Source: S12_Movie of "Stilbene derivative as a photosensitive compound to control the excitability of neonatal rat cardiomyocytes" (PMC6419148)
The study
The authors grow confluent monolayers of ventricular heart muscle cells from 1–2-day-old Wistar rats and test what c-TAB, a stilbene relative of the light-switchable compound AzoTAB, does to their electrical excitability, with and without near-UV light.

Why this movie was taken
It is cited among movies S12–S18, an optical mapping series with trans-c-TAB at different doses (5–30 µM) and two temperatures (room temperature, given as 20 or 23 °C, and 37 °C). The file has no label, so the dose and temperature here are not known, and it could be an untreated control. The cells are loaded with the calcium dye Fluo-4 (greyscale, brighter when calcium rises) and viewed at low magnification with an intensified camera. The paper gives 50 frames per second for its recordings; the true frame interval of this file and the scale are not stated, and about half of the 1000 frames are repeats. Some recordings used electrical stimulation; whether this one did is not stated.

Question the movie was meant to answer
Is there calcium activity in the cell layer under this condition, and if so, where does it appear, does it spread, and how fast and how regularly?

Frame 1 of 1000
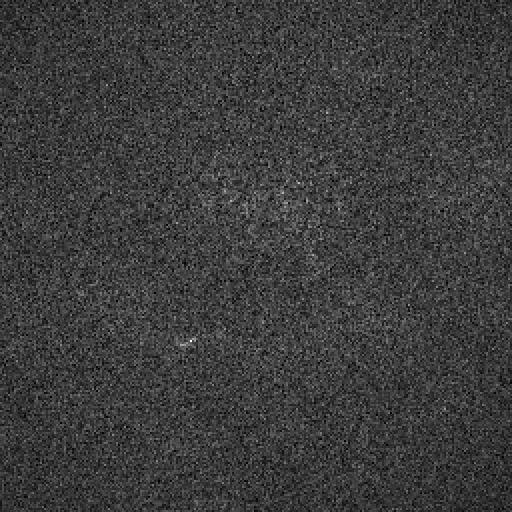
The system is a sheet of neonatal rat ventricular muscle cells, coupled by gap junctions so that it can behave as one excitable tissue. In such layers, sodium current drives the action potential upstroke, L-type channels then admit calcium, and ryanodine receptors release much more from the sarcoplasmic reticulum. SERCA and sodium–calcium exchange clear it again. Current passing through the junctions brings the next cells to threshold, so a calcium rise normally crosses the sheet as a wave, starting at a pacing electrode or at a spontaneously firing group of cells, or circulating in a loop. Related work with AzoTAB found that its trans form suppresses sodium and calcium currents and slows propagation (PMC4807758); the question here is whether the layer still fires and conducts under this condition, whose dose and temperature are unknown.

At this moment most of the layer appears to be near diastolic calcium, but a group of cells just above the centre probably is not. Their Fluo-4 signal, averaged over the patch, is about 16% above the typical level of the field, and a smaller raised patch sits at the right margin. A calcium transient caught in progress would look like this, and so would denser or better-loaded cells; one frame cannot decide. Nor can it tell whether the dim cells are pausing between beats or unable to fire.

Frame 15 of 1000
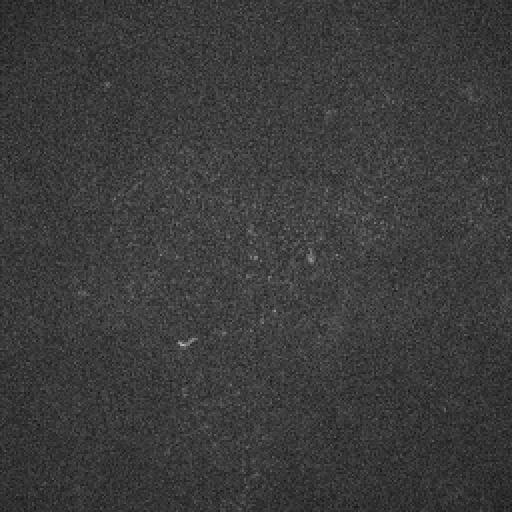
The layer is excitable: a calcium rise is spreading outward through the cells near the middle. The Fluo-4 patch above the centre stays raised at first, then widens to the left and downward while its original upper part starts to dim. Uneven dye loading or cell density would have stayed put, so the patch is mainly a transient in progress.

Probably these cells fired first or carried an earlier wave, and depolarising current through gap junctions then recruited their neighbours while SERCA and sodium–calcium exchange lowered calcium behind. A second group is firing independently of this spread: activity starts at the lower edge and climbs toward the lower middle, with quiet cells still between it and the central front. Cells at the right margin, raised from the start, are also still above rest. At least two fronts therefore share the sheet, which one simple central focus would not produce within a single beat. The signal is patchy and close to the noise, which itself falls after the first frame, so a stimulus site, a focus and a circulating wave cannot yet be told apart.

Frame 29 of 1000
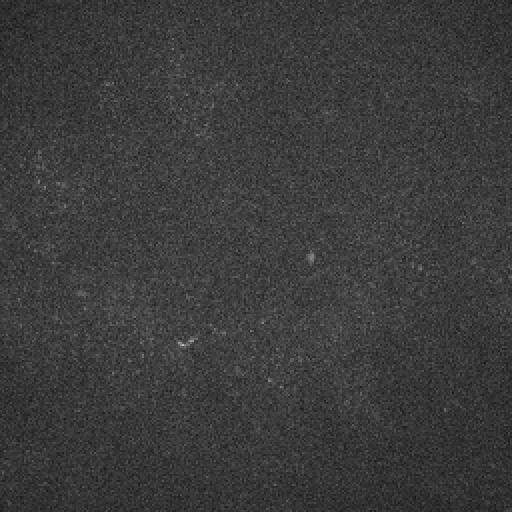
The cells keep passing excitation outward, so the rise near the middle now reads more securely as a propagating wave. Fluo-4 signal fades through the central cells while patchy activity reaches cells farther up and to the left, and also cells below and to the right of centre. This broken, roughly ring-shaped front suggests that each group fires, recruits its neighbours through gap junctions and then clears its calcium. Cells just behind the front are probably still refractory, which would keep the wave moving outward.

The front that climbed from the lower edge meets the descending central front in the lower middle, and the two merge into one band, as colliding waves do when each runs into the other's refractory tissue. To the right, the front reaches the cells bordering the right margin by about frame 21 but does not light up the margin itself. Those margin cells were active at the start, so they have probably not yet recovered. The other gaps in the front could be weakly responding or sparse cells, or signal lost in noise. The central spread alone fits a spontaneous focus or a stimulus site, and does not exclude re-entry.

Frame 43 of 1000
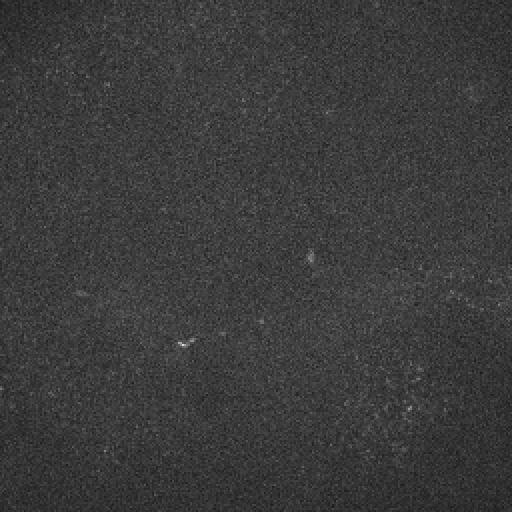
The wave keeps advancing into resting muscle, and the cells behind it recover. Below and to the right of the centre, the cells active earlier return toward baseline while Fluo-4 rises in cells farther out, becoming a cluster of separate bright points. Excitation enters this lower-right region at one narrow place and fans out from there, probably because conduction is poor along the rest of its border. A second patchy band appears near the right margin and shifts slightly downward and outward; it could be a late continuation of the activity seen higher on that margin at the start.

The lag between recruited and recovering groups fits regenerative conduction: each cell fires its own action potential and calcium release rather than receiving calcium by diffusion from its neighbour. The point-like front probably reflects cells differing in calcium release or dye content.

At the upper left the front does not die out. It turns along the top of the field, with cells there firing near frame 30 and cells in the upper middle near frame 38. The centre stays dim, so no second beat has started there, but the wave is now curving back toward recovered muscle, which makes re-entry a real possibility.

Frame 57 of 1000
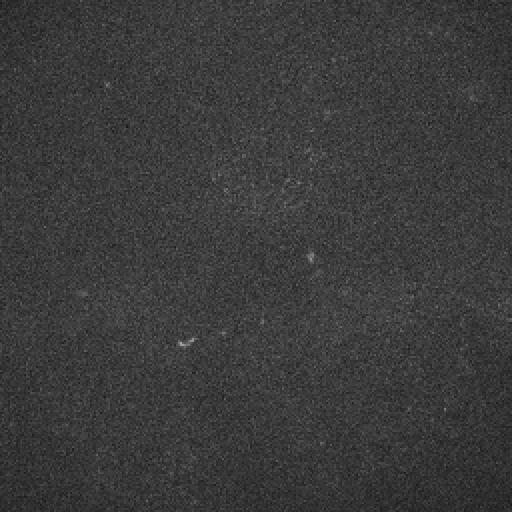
The upper-central cells begin a second activation, reached by the same wave that left them about 56 frames ago. Fluo-4 falls in the upper-left cells, while the curving front in the upper middle moves progressively lower and then strengthens into a broad, granular patch just above the centre, where cells had been dim since their earlier transient. Those cells have evidently regained enough sodium-channel availability and releasable calcium to fire again.

The lower edge is also newly active: excitation reaches it from the lower left near frame 47, so it is a fresh front, not a remnant of the last beat. Meanwhile the lower-right cells pass excitation outward toward their margin. Central firing together with a rising lower-edge front reproduces the opening of the movie, so the whole pattern is repeating.

The path from centre to left and upper left, along the top and back down into the centre can now be followed for one turn, with no gap of silence long enough to require a new start. That makes re-entry the better explanation, although one turn close to the noise does not yet exclude a focus or stimulus firing at the same moment.

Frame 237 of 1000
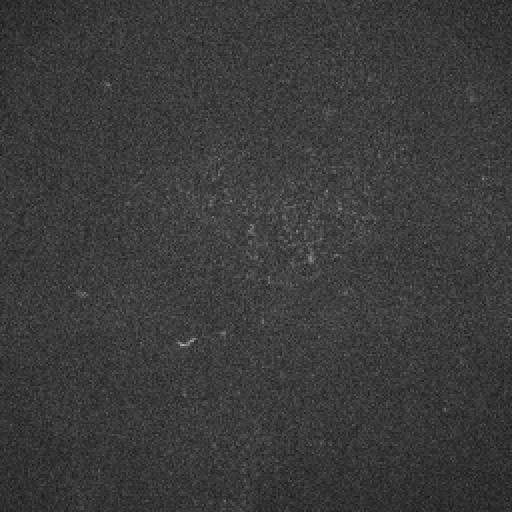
Most of the layer has settled into a repeating rhythm, but the right margin cannot follow it. The central cells are firing again, three beats after frame 57 at intervals of about 54–58 frames, and the same granular cluster lights up each time. The upper right margin, by contrast, fires strongly near frames 120 and 227 and stays near rest on the beat between, although the cells bordering it fire every time. This is 2:1 conduction block: those cells probably need longer to recover, or receive too little current through the border, to answer each beat. Their activity, when it comes, creeps down the margin from the upper right.

The main rhythm looks re-entrant. On successive turns, excitation leaves the centre, reaches the left about 10 frames later, the upper left by about 20, the top by about 35 and the upper middle by about 44, then re-enters the centre as its cells recover. Conduction therefore fills the whole cycle, which is what a circulating wave does and a focus need not do. Spontaneous re-entry is known in neonatal rat cardiomyocyte layers (PMC4452796). A stimulus locked to the same phase is not formally excluded.

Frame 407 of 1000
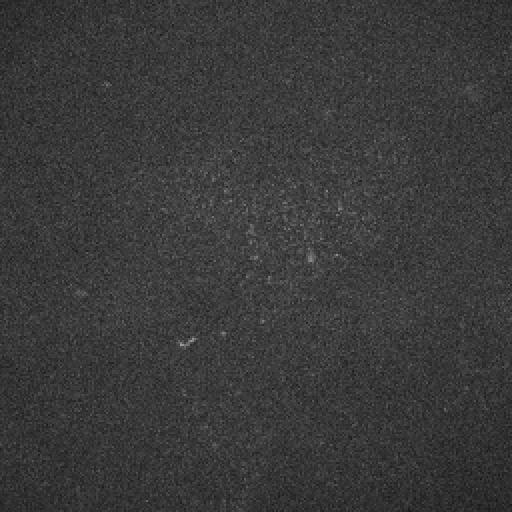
The central layer holds a steady rhythm with no sign of slowing or failing. The central cells are active again 170 frames later, three cycles of 55–58 frames, and their Fluo-4 rise has a similar extent and strength. Excitability, calcium reloading of the sarcoplasmic reticulum and gap-junction coupling therefore seem stable there. The right margin still answers only every second beat: over these three central beats its upper part fires once, near frame 343. Its cells are not failing at random, because the two rates stay locked at one to two.

In the latest cycle the wave again leaves the centre for the upper left, then bends along the top into the upper middle and returns to the centre as those cells recover. This clockwise order keeps some cells active throughout the cycle and supports re-entry around a region above and slightly left of the centre. The near-constant period probably reflects a stable path length and conduction speed. The lower-right region is reached by a side branch that does not return to the loop, and it begins to lag, its last interval stretching to about 61 frames. Regular pacing from a hidden focus or an electrode is now less likely but not excluded.

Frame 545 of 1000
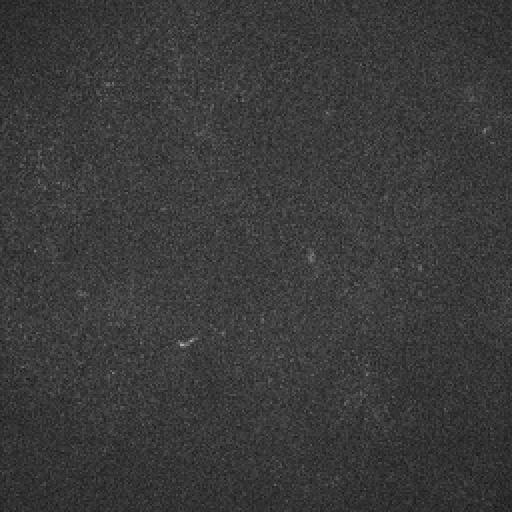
The main rhythm continues, but the lower-right cells receive it late for two beats. The central cells fire near frames 454 and 512, still 57–58 frames apart, with a similar granular Fluo-4 rise. The lower-right cells normally follow the centre by about 35 frames; after the central beats near 396 and 454 they lag by about 45, then catch up with an interval of only about 49. The upper left and lower middle keep their usual times, so this is a local delay on the way into the lower right, probably at the narrow entry where little current is available to excite the tissue beyond.

By now the centre has returned to baseline, while activity has moved to the upper-left, left and lower-right cells. The last cycle supports re-entry again: activity passes from the top through the upper middle into the recovered centre, then spreads outward. A second, oppositely curving limb runs from the lower left along the lower edge, then turns upward toward the lower middle and meets the central front there. The right margin fired near frame 457 but not on the next beat; its quietness now is the skipped beat of the 2:1 pattern and not a loss of activity.

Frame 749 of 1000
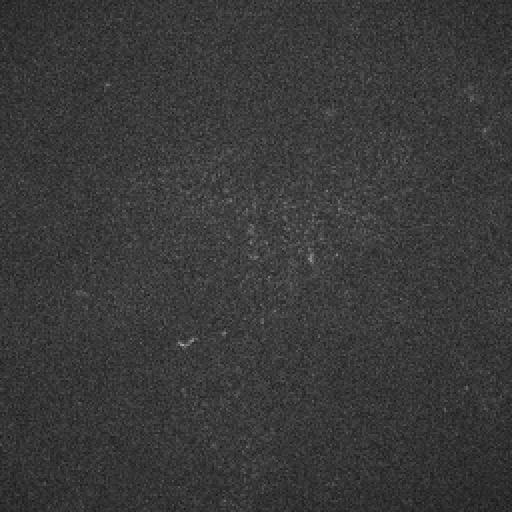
The layer still fires and conducts at a nearly unchanged rate, so whatever the condition is, excitability has not progressively run down. The central cells fire again 340 frames after the beat seen at frame 407, six cycles of about 57 frames, the last slightly short at 53, and their Fluo-4 rise is as granular as before. Sarcoplasmic reticulum reloading and gap-junction coupling evidently keep pace. The lower-right cells are back to their usual lag of about 35 frames behind the centre.

The latest cycle repeats the route: activity leaves the centre for the upper left, reaches the top, then comes down through the upper middle into recovered centre cells. Meanwhile a lower limb passes through the left and lower left, runs along the bottom and climbs toward the lower middle just after the centre fires. The upper loop turns clockwise and the lower one counterclockwise, and both keep their sense from beat to beat, so figure-of-eight re-entry sharing a central path is the best reading. A regular pacemaker or stimulus would have to imitate both loops. The right margin continues to fire on alternate beats, strongly near frames 571 and 683, so its varying participation is a stable 2:1 block.

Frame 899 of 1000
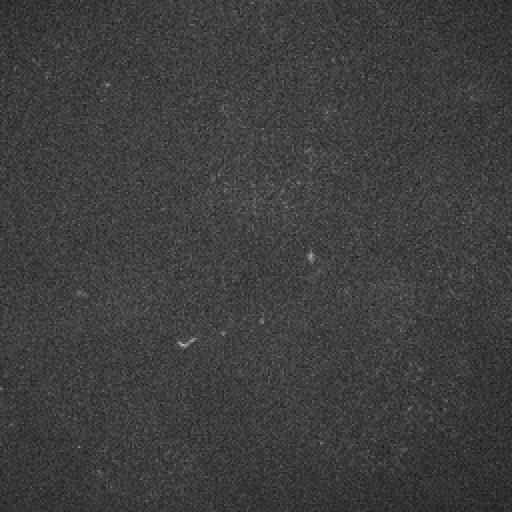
The layer is still firing, and the upper circuit has quickened slightly. Cells just above the centre are beginning another Fluo-4 rise, and the last two central intervals are about 53 and 52 frames, against 57 before. The lower limb keeps intervals of 57–58, so cells in the lower middle now follow the centre by about 12 frames in place of 5. The two loops are therefore not rigidly locked: each probably has its own circuit time. Each group still has time to recover sodium channels and refill its sarcoplasmic reticulum.

From about frame 855 the whole field brightens by some 15% within 20 frames and then slowly fades. Inert debris brightens with it, so this is extra light and not a calcium rise, and the beats continue through it. The quickening had begun slightly earlier, so the light need not be its cause.

Within the cycle the front leaves the centre for the left and upper left, turns along the top and comes down through the upper middle before the centre re-fires, again as expected for re-entry. The lower-right cells are excited by the descending central front, which enters their region beside the place where it meets the climbing lower limb. The right margin remains out of step, at roughly half the rate.

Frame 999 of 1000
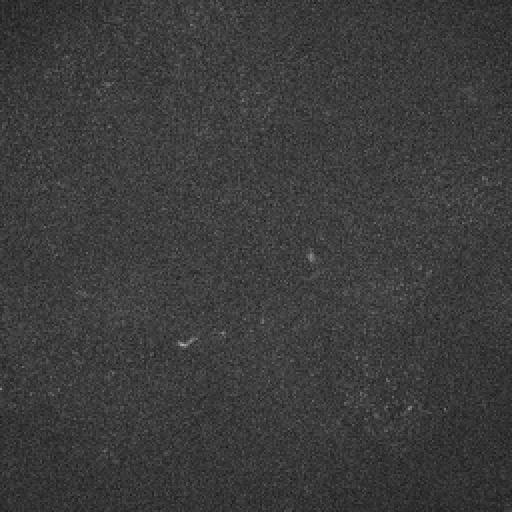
The layer completes another conducted beat and is still cycling when the movie ends. The central interval lengthens again, to about 59 frames after two of 52–53, so the rhythm is regular but not exact. If the distinct frames really were taken at 50 per second, the average beat of about 56 frames would last roughly 0.56 s, but the timing is unconfirmed. The lower-right cells wobble more: after the quick central beats they fire late, about 45 frames behind the centre, then again near the end after a short interval of about 53.

In this cycle, upper-middle activity precedes a rise above the centre, which becomes a strong granular Fluo-4 response. The front then widens into a broken ring, reaching cells on the left and at the border of the right margin, and meets the climbing lower limb in the lower middle, while the centre clears its calcium. By the end, top, upper-left and right-margin cells are active and the centre is dim, probably repolarised and becoming excitable again. The lower-right cells light up progressively downward and outward behind the descending central front.

Re-entry is the favoured reading, since the circuit can be followed on nearly every turn; a stimulus record would be needed to exclude pacing outright. Whatever the condition, it did not abolish excitability, although conduction into the right margin fails on every second beat.

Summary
Neonatal ventricular cells act as one excitable tissue. Sodium current and L-type calcium entry drive each action potential, ryanodine receptors release stored calcium, SERCA and sodium–calcium exchange clear it, and gap-junction current recruits neighbours. Fluo-4 reports the calcium step. In this layer, excitation circulates. It leaves the cells just above the centre, reaches the left after about 10 frames, the upper left by 20, the top by 35 and the upper middle by 44, and re-enters the centre about 56 frames after it left. This clockwise turn repeats from the first frame to the last. A second limb turns the other way, from the lower left along the lower edge and up to the lower middle, where it meets the central front. The central cells fire every 52–59 frames (mean 56) with no run-down or alternation in size. The lower-right cells follow on every beat, through one narrow entry. The right margin fires on only every second beat. Near frame 855 the whole field brightens by about 15%, debris included, so that step is light and not calcium.

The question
Yes, there is calcium activity; it covers nearly the whole layer and spreads as waves. It is fairly regular: about 56 frames per beat, or 0.56 s if distinct frames were taken at 50 per second, and about twice that at the right margin, some 13% of the field. Activation takes about 35 frames from the centre to the lower-right cells, nearly half the field width away. Without scale or confirmed timing this gives no true velocity. The source is most likely figure-of-eight re-entry, because conduction fills the whole cycle around two oppositely turning centres; no stimulus record is available to exclude pacing outright. Movies S13 and S14 appear to show the same layer, with the same debris and responsive cell clusters, beating more slowly (about 61 and 71 frames). S13 keeps the same upper loop; in S14 it is no longer found. With doses and temperatures unlabelled, this cannot be assigned to trans-c-TAB.

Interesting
1. The right margin shows 2:1 block. Cells bordering it fire on every beat, but its upper part responds strongly on one beat and hardly at all on the next. Slow recovery or too little current across the border could explain this. The pattern is certain, its cause is not. Slowing the rhythm by pacing should restore 1:1 conduction if recovery is limiting; connexin-43 and cell-type staining along the border would test coupling.

2. Delay into the lower right varies without lost beats. It is usually about 35 frames, but about 45 after the central beats near frames 396, 454 and 899, while the upper left keeps time. Marginal conduction at the narrow entry is likely. Voltage mapping at the entry, with sodium current partly blocked, would test whether it fails first.

3. The two loops are not rigidly locked. The lower middle follows the centre by 1 to 12 frames, because the upper circuit's period varies more than the lower one's. One loop may at times drive the other. A longer record, phase tracking of both cores and a resetting pulse to one of them would show which leads.

